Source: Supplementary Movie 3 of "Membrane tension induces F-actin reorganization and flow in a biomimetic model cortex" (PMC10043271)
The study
The authors build a minimal, cell-free model of the cell cortex by enclosing purified proteins inside giant liposomes (egg PC, cholesterol, nickel lipid). VCA bound under the membrane activates Arp2/3 to make a thin branched actin layer; cofilin, gelsolin and skeletal muscle myosin II filaments are also enclosed. They ask how stresses in the membrane and in the actomyosin layer affect each other, mostly in liposomes adhering to coated surfaces.

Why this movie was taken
It is one of a pair of non-adherent liposomes, one with low and one with high myosin filament density; this is the low-density one. No cells are present. Actin is red and myosin is green, so overlap looks yellow. In this study myosin is enclosed with the inhibitor blebbistatin, which is inactivated by 488 nm light. Single panel, fluorescence microscopy; the membrane is not shown in its own colour. The printed clock runs from 0.0 to 15.5 min over 32 frames, about 0.5 min apart. Scale bar 10 µm.

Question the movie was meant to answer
What, if anything, happens over time to the liposome's outline and to the actin and myosin in it, when myosin filaments are sparse and there is no adhesion?

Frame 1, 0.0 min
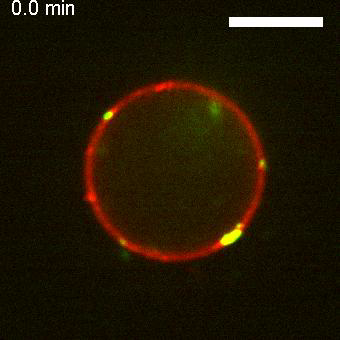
This liposome is a stripped-down cell cortex. VCA, anchored to nickel lipids on the inner leaflet, activates Arp2/3, so branched actin grows as a thin shell against the membrane. Skeletal myosin II filaments bind that shell and, once 488 nm light inactivates blebbistatin, can walk on actin and pull it together; gelsolin and cofilin sever filaments, which should make the network easier to remodel or break. With no adhesion to hold the membrane out, the test is whether a few motors can build enough stress to deform the vesicle, or whether contraction stays local or tears the actin off the membrane.

At the start the cortex is assembled and shows no strain at the scale of the vesicle. Actin forms a continuous rim around an outline that is circular to within about 1% and about 19 µm across, with much weaker signal in the lumen, so much of the visible actin is at the membrane. The rim has a few denser actin patches. Myosin is sparse and uneven: one large cluster about 2.5 µm long, a smaller bright one almost opposite, and a few fainter spots on or near the rim. One fainter spot lies just inside the rim within a broad diffuse haze, so some myosin probably sits on cortex above or below this section. The clusters overlap actin, so they are probably bound to it, but whether they are already pulling cannot be told from one frame. The round shape suggests that membrane tension and enclosed volume currently dominate.

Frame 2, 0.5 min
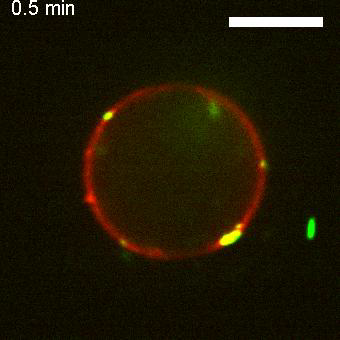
The actin shell has become dimmer and uneven within half a minute, and the vesicle begins to flatten slightly. The whole rim loses roughly a fifth to a quarter of its actin signal, but two roughly opposite arcs, each about 5 µm long, fall to nearly a third of theirs. One lies beside the large myosin cluster, and the other has lost the dense actin patch it carried at the start. The flanks keep more of their signal, so uniform bleaching does not explain the pattern. The two thin arcs are also where the outline has moved inward, so the vesicle is about 0.3 µm shorter across them and about 0.2 µm wider the other way. Motors may be drawing actin out of weak stretches while gelsolin and cofilin sever filaments there. However, no actin has visibly built up at the clusters, and a tilt or focus change could also dim and draw in opposite arcs, so the thinning needs to persist to count as rupture.

The myosin clusters have barely moved along the rim, which argues against in-plane rotation of the vesicle and suggests they are held in the network. The bright body now outside appears only in the myosin channel in this frame and is probably a drifting aggregate, not material expelled from this cortex.

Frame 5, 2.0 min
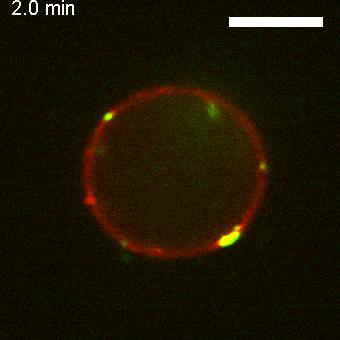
The cortex stays continuous while the vesicle settles into a shallow flattening. Its height falls by another 0.5 µm or so and its width hardly changes, so the outline becomes an ellipse about 19.6 by 18.5 µm, with the section area only about 3% smaller than at the start. Sparse motors could be drawing the shell in along that axis, but the actin rim also broadens as this happens, so a tilt or focus change is at least as likely.

The two arcs that looked thin at 0.5 min regain about half again as much actin signal while the rest of the rim goes on dimming, so the shell becomes even again and early rupture is unlikely. Arp2/3 could have refilled those stretches, but a passing tilt, focus change or membrane undulation explains a brief dip on opposite sides more simply. Overall the rim has lost about a third of its starting signal without matching actin build-up at the motors. That fits defocus, bleaching or some loss of filaments better than actin being gathered.

The large and small myosin clusters remain about 18 µm apart, and the fainter spots and the actin patch on the flank also hold their places relative to them. The network therefore probably anchors the motors, and any pulling is balanced locally.

The outside body appears once more, now in the actin channel, and then leaves; it is probably a drifting particle caught by sequential channels.

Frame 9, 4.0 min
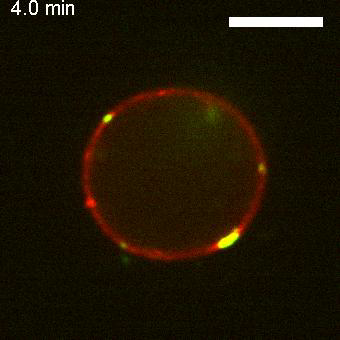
The cortex is holding a mechanical standstill: between two and four minutes the shallow flattening goes no further and the actin shell does not break. The outline keeps the same slightly flattened circle, about 19.7 by 18.5 µm, and actin remains continuous. The early loss of rim signal has also stopped, although imaging continues, so steady bleaching alone does not account for it. The main myosin clusters and the dense actin patch on the flank keep their spacing, so the network is not flowing measurably toward any motor. Membrane tension, enclosed volume and the actin shell probably balance whatever local pulling exists.

The one possible sign of motor activity is local. The large myosin cluster and the small satellite at its end become harder to tell apart, ending as one elongated body along the rim. Myosin may be drawing in a neighbour over well under a micron, but at this resolution a small reorientation would look the same.

Two faint myosin spots just inside the rim fade progressively while the actin rim looks thinner and sharper. A small focus change explains both better than motor detachment or cortical compaction.

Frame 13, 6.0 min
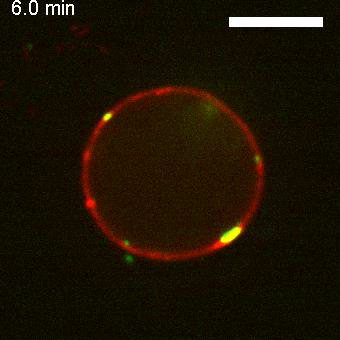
The cortex makes its first clear motion, mostly in the last minute, and it moves largely as one piece. The faint myosin spot on the flank nearest the large cluster slides about 1 µm away from that cluster, while the large cluster shifts about 0.5 µm the same way around the rim. The small cluster and the other faint spots move less, in a pattern that fits the free vesicle rotating by about 3° in the plane and drifting about 0.5 µm. That leaves mismatches of no more than about 0.4 µm, largest at the faint spot, where the flank has also begun to move inward. The actin patch on the opposite flank seems to stay put, but rotation and drift would nearly cancel there. Since the motors are not converging, turning of the vesicle explains the motion better than contraction toward a centre, though slight slip of the shell along the fluid membrane remains possible.

At 6.0 min myosin at the faint spot sits beside, rather than on, its denser actin. Motors may have moved along the network, but similar offsets at the large cluster suggest that sequential channels caught a moving vesicle. The actin rim remains continuous and the vesicle about 19 µm across. Faint actin-bearing fragments outside are probably debris drifting in, since this shell shows no break.

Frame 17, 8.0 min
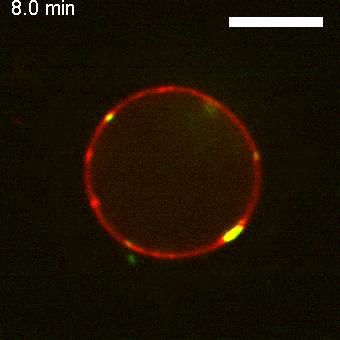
The cortex stops turning, but it does not return to its earlier shape. By 6.5 min the flank beside the faint rim spot has moved inward by about half a micron since 5.5 min, so the vesicle becomes nearly round again, about 19.1 by 18.6 µm. The width then creeps down a little further to 8.0 min and the section area falls from about 260 to 251 µm². The step at 6.5 min could be a tilt of the free vesicle, but the slow narrowing after it is steady from frame to frame, so weak cortical shortening or slow water loss has to be considered.

The large and small myosin clusters stay about 18 µm apart, the denser actin patches keep their order around the rim, and actin remains continuous. Actin becomes denser by roughly a sixth to a quarter along the rim beside the faint internal myosin spot, while most of the remaining shell keeps its signal. Motors there may be gathering actin locally, although that stretch could also be coming into better focus.

Myosin at the fainter rim spots overlaps actin again by 6.5 min and stays that way. This supports vesicle motion between channel exposures at 6.0 min rather than motors walking off their denser actin. With so few clusters, pulling probably stays local, or is too weak to overcome membrane tension and the shell's resistance.

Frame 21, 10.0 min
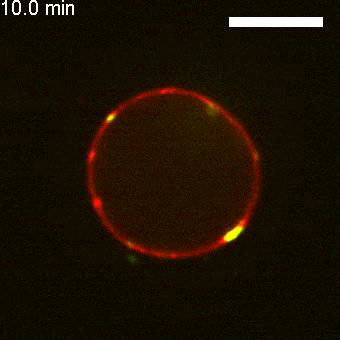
The vesicle continues its slow change in shape, without cortical collapse. The flank carrying the two bright actin patches moves inward by about 0.3 µm in small steps, the side between the small cluster and the internal myosin spot by about 0.2 µm, and the opposite flank by only about 0.1 µm. Width falls by about 0.4 µm and height by about 0.2 µm, and the section loses close to 4% of its area. The drift is too steady to be noise. The large and small myosin clusters still sit about 18 µm apart and actin shows no gap, so the shell is not gathering around either of them. Slow water loss or focus drifting off the equator could shrink the outline as well as weak contraction.

The loss is greatest across the axis at right angles to the line joining the two main clusters. There the rim beside the faint, slightly internal myosin spot visibly flattens from about 9.0 min, and its actin remains denser than before. Motors may be pulling that patch inward, but a membrane undulation or tilt would look similar. The large cluster bends nothing visibly, so myosin amount alone does not predict where the outline changes.

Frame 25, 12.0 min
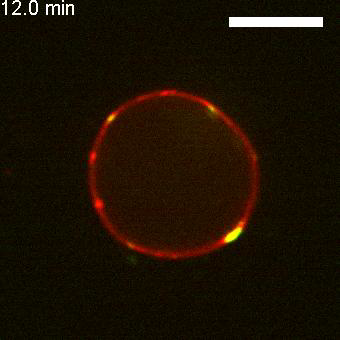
The cortex keeps a slow, shallow inward drift, still without tearing or gathering around a motor. Width falls by about another 0.2 µm and height now by a similar amount, yet the large and small myosin clusters stay about 18 µm apart. The vesicle is therefore flattening across that axis rather than shrinking evenly, so simple water loss or focus drift does not explain everything.

The flattened flank has persisted for about three minutes, which makes a passing membrane undulation less likely. There the actin rim moves inward by a few tenths of a micron while the faint myosin spot barely moves, so the spot changes from lying inside the rim to overlapping it. Local motors may be drawing the shell inward, or the spot may sit on membrane out of the focal plane that is now coming into section; its sharper look fits the second. Any contraction remains weak and local, and actin stays continuous.

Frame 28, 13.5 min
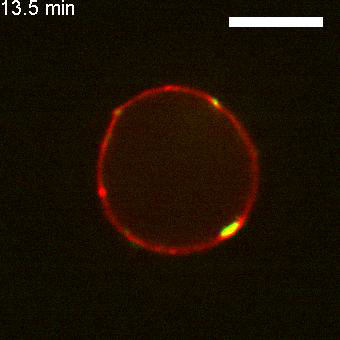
The cortex has now locally deformed the vesicle, mostly between 13.0 and 13.5 min. The flank that carried the two bright actin patches straightens and moves inward, cutting the width from about 18.1 to 17.1 µm while the height stays near 18 µm. Actin bends into a distinct corner at the small myosin cluster, which comes about 0.8 µm closer to the large cluster, the first clear change in their spacing.

A focus change alone would not give a sphere such a corner, so the shell is probably under uneven stress, with that cluster as a pulling point or hinge. Still, one actin patch disappears and the cluster dims, so some rotation out of plane probably contributes, and motor pulling is not proven. Actin shows no gap.

At 13.0 min, myosin appears shifted from actin in the same direction around the whole rim. The vesicle then lies shifted that way, so it moved between channel exposures; motors did not detach.

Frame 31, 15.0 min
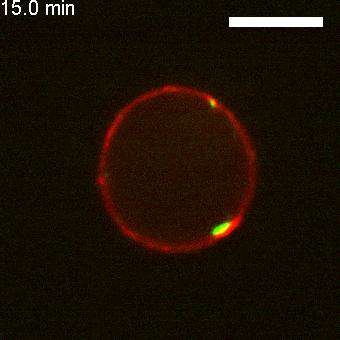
The cortex does not keep the corner. Most of it rounds out between 13.5 and 14.0 min, as the rim beside the small myosin cluster draws in by roughly half a micron. The shell and membrane therefore probably deformed elastically or through a passing rotation, and my idea of a lasting pulling point or hinge looks weaker. The vesicle does not regain its lost width; it narrows gradually by a further 0.4 to 0.5 µm, with a smaller loss of height.

The actin patch on the narrowed flank slides about 1.3 µm along the rim toward the former corner, mostly in the first half minute, so the network may be slipping or relaxing. However, the small cluster and a nearby faint myosin spot fade out by 15.0 min while another faint spot appears, so a tilt or focus change is also bringing in a different section.

At 15.0 min myosin sits inward of actin at several places. The large cluster overlapped actin at 14.0 and 14.5 min, so motion between channel exposures remains likelier than detachment. Actin shows no gap.

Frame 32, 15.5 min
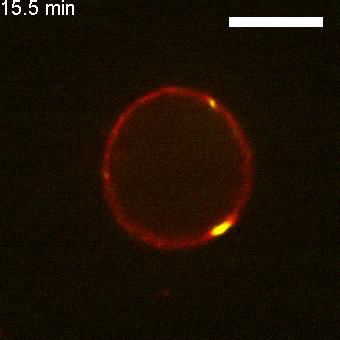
The apparent section of the cortex shrinks abruptly, with both narrowed flanks moving inward by about 0.5 µm, so width falls by about 1 µm and height by about 0.4 µm. Myosin does not gather. The large cluster and the brighter small spot stay about 13.5 µm apart and nearly stationary, while actin now overlaps them. Myosin at 15.0 min already lay where this smaller actin rim now sits, so much of the change probably fell between that frame's channel exposures, which again argues against detachment.

Since opposite sides moved inward together, sideways drift alone cannot explain those offsets. Cortical contraction could, but the rim is also dimmer and more diffuse in places, as expected if the free vesicle moved vertically and is now cut off its equator. This last step is therefore weak evidence for contraction.

Over the whole movie, the sparse-motor vesicle narrows and flattens, but its actin shell remains continuous around the section and never collapses into a clump.

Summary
This liposome carries a minimal cortex. Membrane-bound VCA activates Arp2/3 to build a thin branched actin shell, which gelsolin and cofilin can sever and myosin II can pull on. Membrane tension, enclosed volume and the shell's stiffness oppose that pull. At 0.0 min, actin formed a continuous rim about 19 µm across, with one large myosin cluster, a smaller one almost opposite and a few faint spots. In the first 2 min the rim lost about a third of its signal and the section flattened to about 19.6 by 18.5 µm, then held. Near 6.0 min the vesicle turned by about 3°, and by 6.5 min it was nearly round again. From then until about 12.5 min the section shrank slowly, by about 1.5% of its area per minute, mostly across the axis at right angles to the line between the two main clusters. At 13.5 min one flank straightened and a corner formed at the small cluster, but most of it rounded out by 14.0 min. By 15.5 min the section measured about 16 by 17.5 µm. Actin never visibly broke or gathered into a clump, and the large myosin cluster stayed on the shell. Weak local pulling may have contributed, but rotation and focus drift also altered the section.

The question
The movie answers this partly. It shows clearly that, with sparse myosin and no adhesion, the actin shell stayed at the membrane as a continuous rim and did not collapse into a clump (0.0, 8.0, 13.5 and 15.5 min). Myosin did not gather: the two main clusters stayed about 18 µm apart until 12.5 min, then came to about 17 µm by 14.5 min along with the narrowing outline, before the small one faded. The outline did change: it narrowed gradually from about 6.5 min and briefly formed a corner (13.5 min). Whether motors caused this is unclear, because there is one focal plane, the vesicle moved, and the last step may be a section off the equator. In the high-density partner movie, a larger liposome about 28 µm across opens on one side and crumples to about 19 µm within 15 s, so the low-density vesicle changes far more slowly and mildly. One vesicle of each kind cannot establish the effect of density. In related liposomes from other work, branched actin alone damped motor-driven shape change (PMC11236970), which may help explain the mild response here.

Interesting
1. The cortex bent into a corner at the small myosin cluster (13.5 min), while the large cluster bent nothing obvious. Local shell weakness or attachment may matter more than motor amount. Confidence is low to moderate, since the corner was brief and the cluster was fading. Fast 3D imaging with a membrane dye, with and without blebbistatin inactivation, would test it.

2. Narrowing was slow and steady from about 6.5 min and sped up after 13.0 min. Severing may gradually weaken the shell until weak pulling can deform it; water loss, light damage or focus drift could also explain it. Confidence in the time course is moderate, in the cause low. Omitting gelsolin and cofilin, or myosin, under equal illumination would separate these.

3. The section lost about a quarter of its area after 4.0 min, yet actin signal per length of rim hardly changed over most of the shell. The exception was the flattening stretch beside the internal myosin spot, where it rose by roughly 20 to 35% between 6.0 and 12.0 min. If the whole vesicle shrank, it lost roughly a third of its starting volume, and bleaching or filament loss must have hidden a denser shell; otherwise it lengthened out of plane or the section moved. Confidence is low. Z-stacks with a lumenal volume dye would decide.

